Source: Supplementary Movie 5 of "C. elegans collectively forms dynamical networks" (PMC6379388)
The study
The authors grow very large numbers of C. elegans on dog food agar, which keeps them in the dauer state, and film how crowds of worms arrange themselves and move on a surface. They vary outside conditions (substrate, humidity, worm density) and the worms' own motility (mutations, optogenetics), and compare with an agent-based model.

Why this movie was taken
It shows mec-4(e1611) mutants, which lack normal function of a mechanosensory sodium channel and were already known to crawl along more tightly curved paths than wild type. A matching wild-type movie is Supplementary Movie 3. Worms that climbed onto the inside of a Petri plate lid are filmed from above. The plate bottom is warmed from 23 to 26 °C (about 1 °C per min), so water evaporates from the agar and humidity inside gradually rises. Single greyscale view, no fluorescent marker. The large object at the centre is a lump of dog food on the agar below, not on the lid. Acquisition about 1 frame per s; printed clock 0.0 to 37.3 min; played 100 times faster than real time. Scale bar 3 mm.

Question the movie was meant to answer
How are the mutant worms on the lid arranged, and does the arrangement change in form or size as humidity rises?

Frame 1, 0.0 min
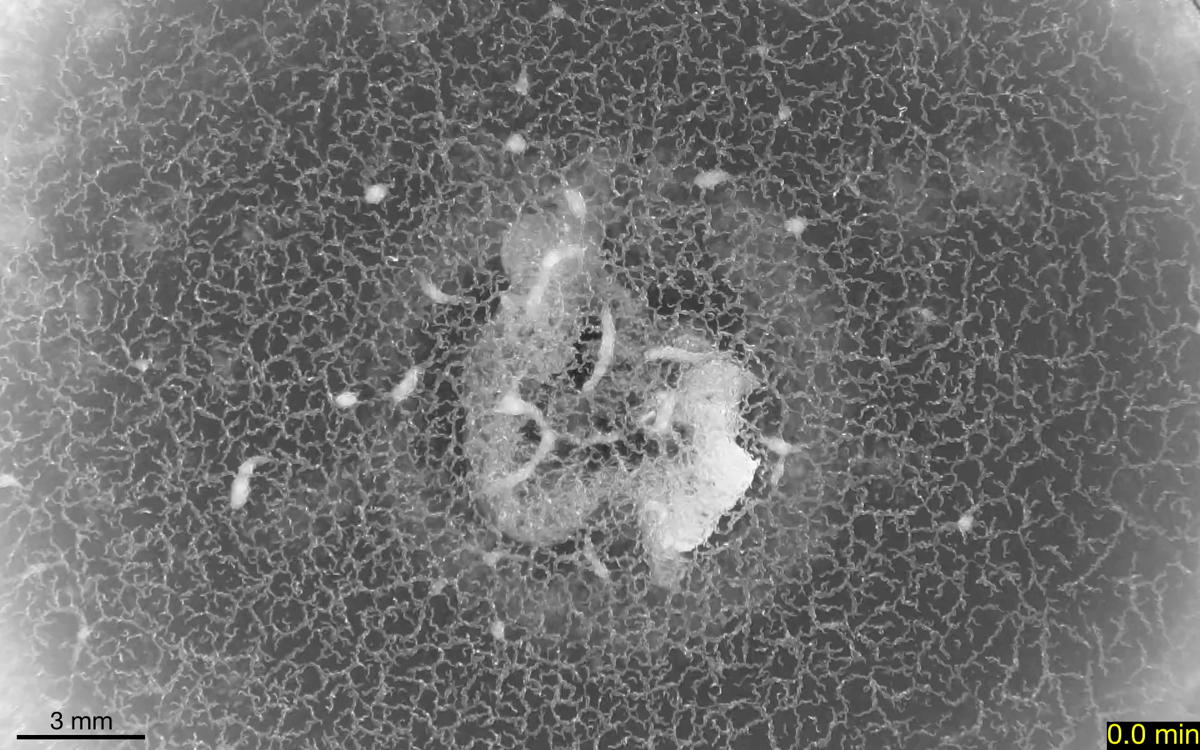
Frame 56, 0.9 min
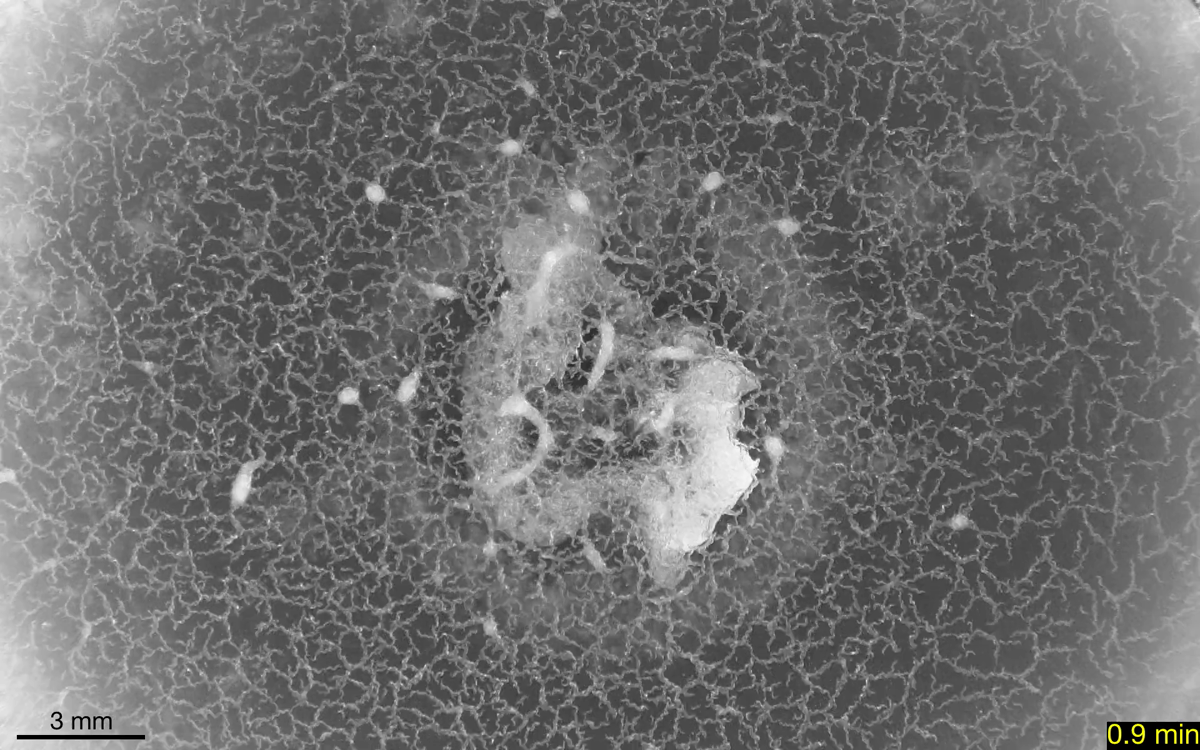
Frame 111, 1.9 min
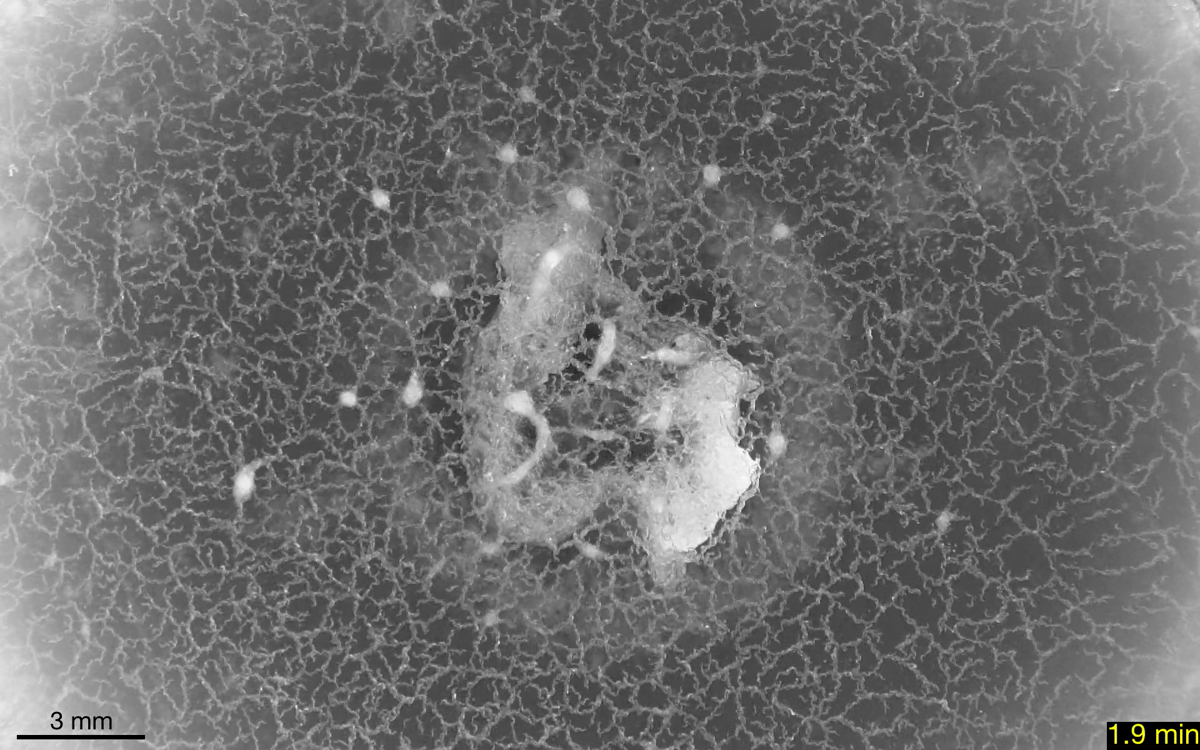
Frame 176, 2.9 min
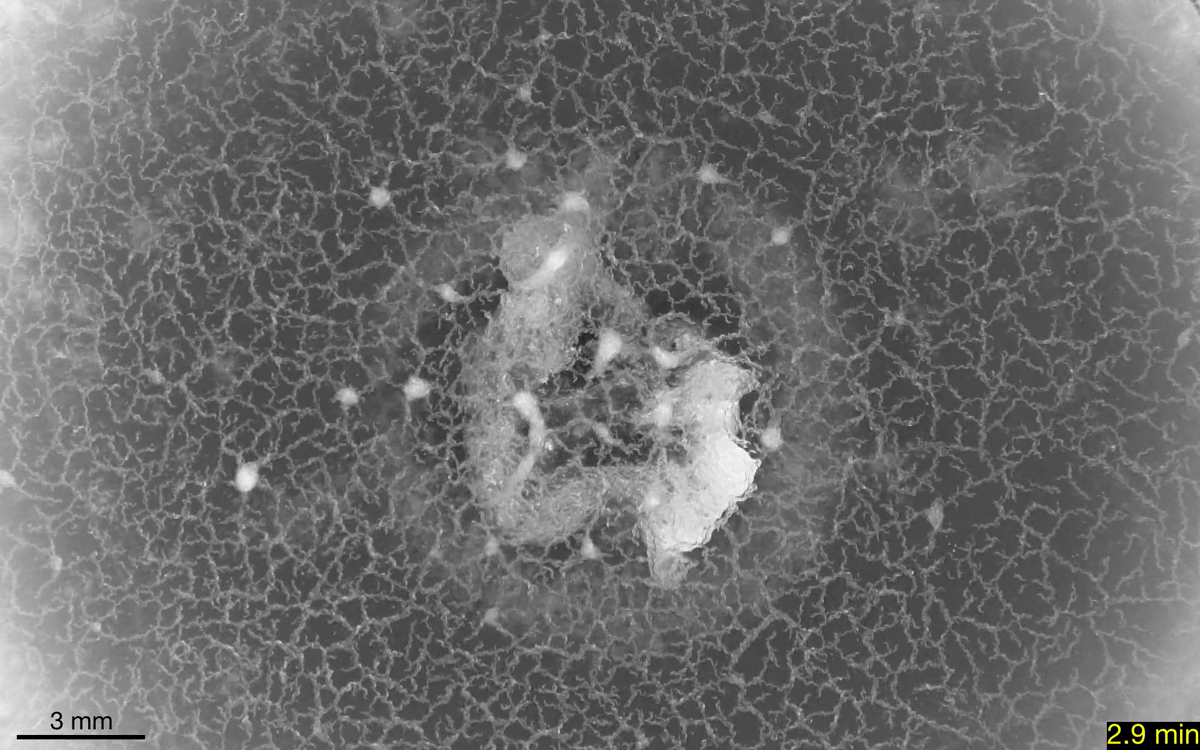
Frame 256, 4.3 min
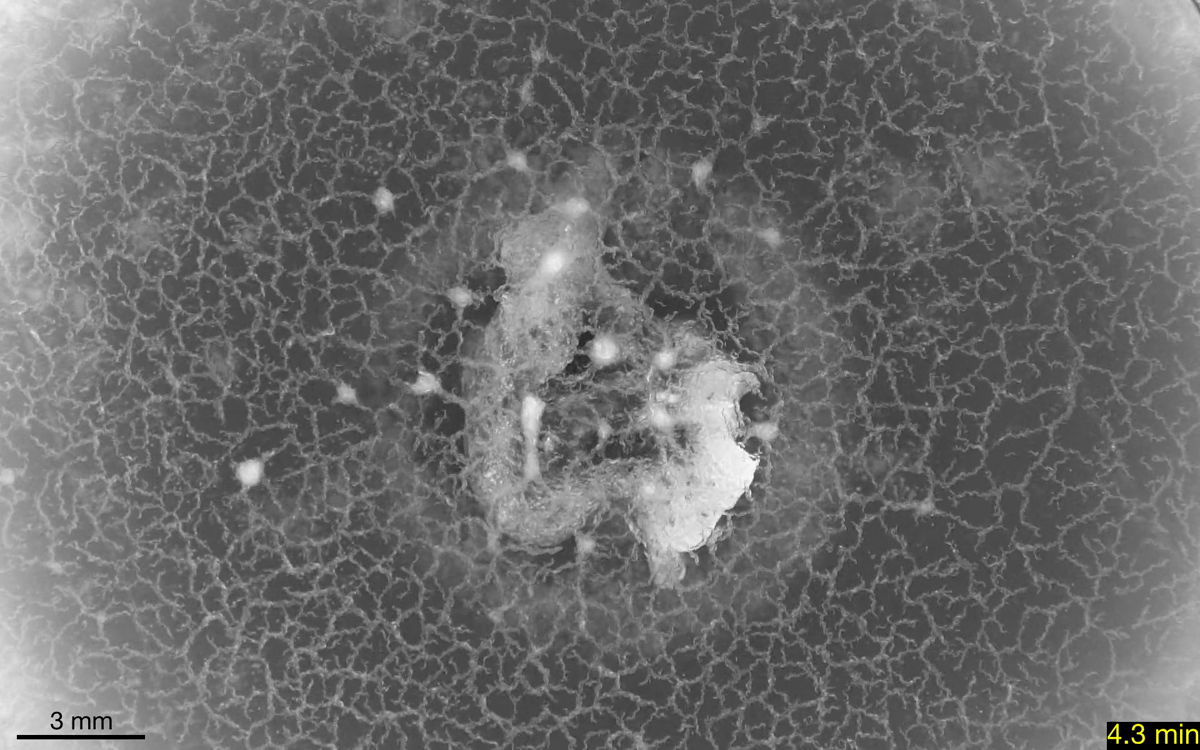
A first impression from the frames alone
Many worm columns shorten over the same few minutes, before and during early mesh coarsening. At the start several clumps are curved rods about 1-2 mm long. Between about 2 and 6 min several of them, not touching one another, shorten into rounder blobs, while the film network is still fine or only starting to coarsen. Independent piles would not be expected to change together, so a shared cue (moisture, warming, or the end of an earlier disturbance) probably acts on all of them. If these are three-dimensional dauer towers, or bridges between food and lid, the crowd has a second, out-of-plane state that collapses into the film as conditions change. The notes describe clumps one by one and do not discuss their synchrony. Height is not visible, so tilting remains an alternative.

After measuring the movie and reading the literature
Several worm clumps shorten early in one movie
In one movie of a warming plate of mutant worms, 9 of 15 hand-picked thick clumps became shorter over about the first four minutes, and the cause and any change in their height could not be tested.

Three tests the interpretation needs could not be run: a constant-humidity movie of this mutant, a side view, and a chance test of synchrony. The cause and the third dimension are therefore untested.

What is seen is narrower. Besides its fine mesh, this mutant plate carries thick clumps, several of them curved rods. I tracked fifteen, chosen by eye. Nine of fifteen shortened by at least 15% within about four minutes: seven rods by 31-66%, one short clump by 17%, and the hook from about 2.85 to 2.09 mm. The other six hardly changed; five of these were compact from the start. The rods cluster in time, with six half-times between 1.1 and 2.4 minutes, but the hook is slower and another rod could not be timed well. Shortening is already under way in frame 1, so its onset is missed and the first reader's 2-6 minutes is late for most.

Relative mesh scale had risen 13-18% by four minutes and 47-70% by 10.6. The shortening thus overlaps the start of coarsening and precedes most of it. Afterwards 12 of 14 clumps lengthen by at least 15%, but outlines then include strands they join, so I do not call it a reversal.

Do they retract or tilt? Five of seven rods widened, one about two-fold with its blob ending near mid-rod; two did not widen, and four blobs ended nearer one end. The hook straightens first. This leans towards rounding but leaves tilting open. Loss of worms into the mesh may contribute. Smooth bodies and a fading tail suggest columns below the lid, judged by eye only.

A shared cue is plausible. The plate was held five minutes at 23 °C and then warmed, and humidity is reported to strengthen attraction. Yet the plate-wide calming from frame 1 would also follow handling or lighting, and wild type calms too.

Two other movies were inspected and neither has such rods, so nothing repeats. Stills of a second mec-4 allele show compact clumps, too sparse to time. The second segmentation disagreed for one rod at frame 1, and my hole areas are larger than the paper's.

The paper prints the clumps in Fig. 2b but does not discuss them in the passages I read. It does report rounding into aggregates later, in wild type. What is left as new is a modest, single-plate observation. A humidity log, a side camera and a constant-temperature control would settle it.

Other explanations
1. Decay after handling or lighting, independent of humidity (about 25%). For: under way at frame 1; inter-frame change is highest at the start here and in wild type. Against: a 5 min hold preceded imaging. No test available.
2. Tilting to vertical without true shortening (about 15%). For: B and I did not widen; A, B, G, H end at 0.2-0.4 along their initial axis, as a tilt about a fat end could give; excess brightness falls (A 62 to 46, B 45 to 33, H 64 to 42 thousand units). Against: E ends at 0.58 and doubles in width. D's 1.07 is uninformative because it drifted. Defocus could widen a tilted column.
3. Worms drain into the mesh (about 10%, may coexist). For: area and excess signal fall in several clumps, tails join strands. Against: E keeps about 90% of its signal (44 to 40).
4. Independent shortening plus choice of long clumps (about 5%). For: choosing long ones favours later shortening, and no chance test was made. Against: clumps over 0.75 mm fell from 7 of 14 to 0 of 14 at 4 min, and the compact ones did not lengthen meanwhile.
5. Segmentation artefact: under 2% for the rods overall, visible by eye.

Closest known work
Nearest paper opened: PMC6379388 (source). Same worms, same ramp; it reports coarsening and wild-type collapse into simple aggregates at 17.4 min. Left as new: in one mec-4(e1611) plate, 9 of 15 thick clumps shorten in the first 4 min, before most coarsening.
Abstracts only, not opened: PMC10523214 (entangled worm blobs change shape with stimuli), PMC10495593 (tubificine worms form spherical blobs), PMC10393159 and PMC5561207 (single dauers nictate). Dauer towers are recalled from memory; searches 20 and 32 did not return that paper, so the comparison is untested.

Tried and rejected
The first segmentation timed out and one script failed; replaced in a check. Automatic traces of F (tail cut) and H (split) are unreliable early. G at the lower threshold merged with food at frame 1. The cross-strain detector mostly returned wild-type mesh junctions, so the wild-type negative rests on viewing. Cylinder-to-sphere volume ratios, 0.25 (the merged G trace) to 3.1, do not show conserved volume. My earlier wording 'nine or ten clumps', 'reversible' and general widening was too broad and is withdrawn.

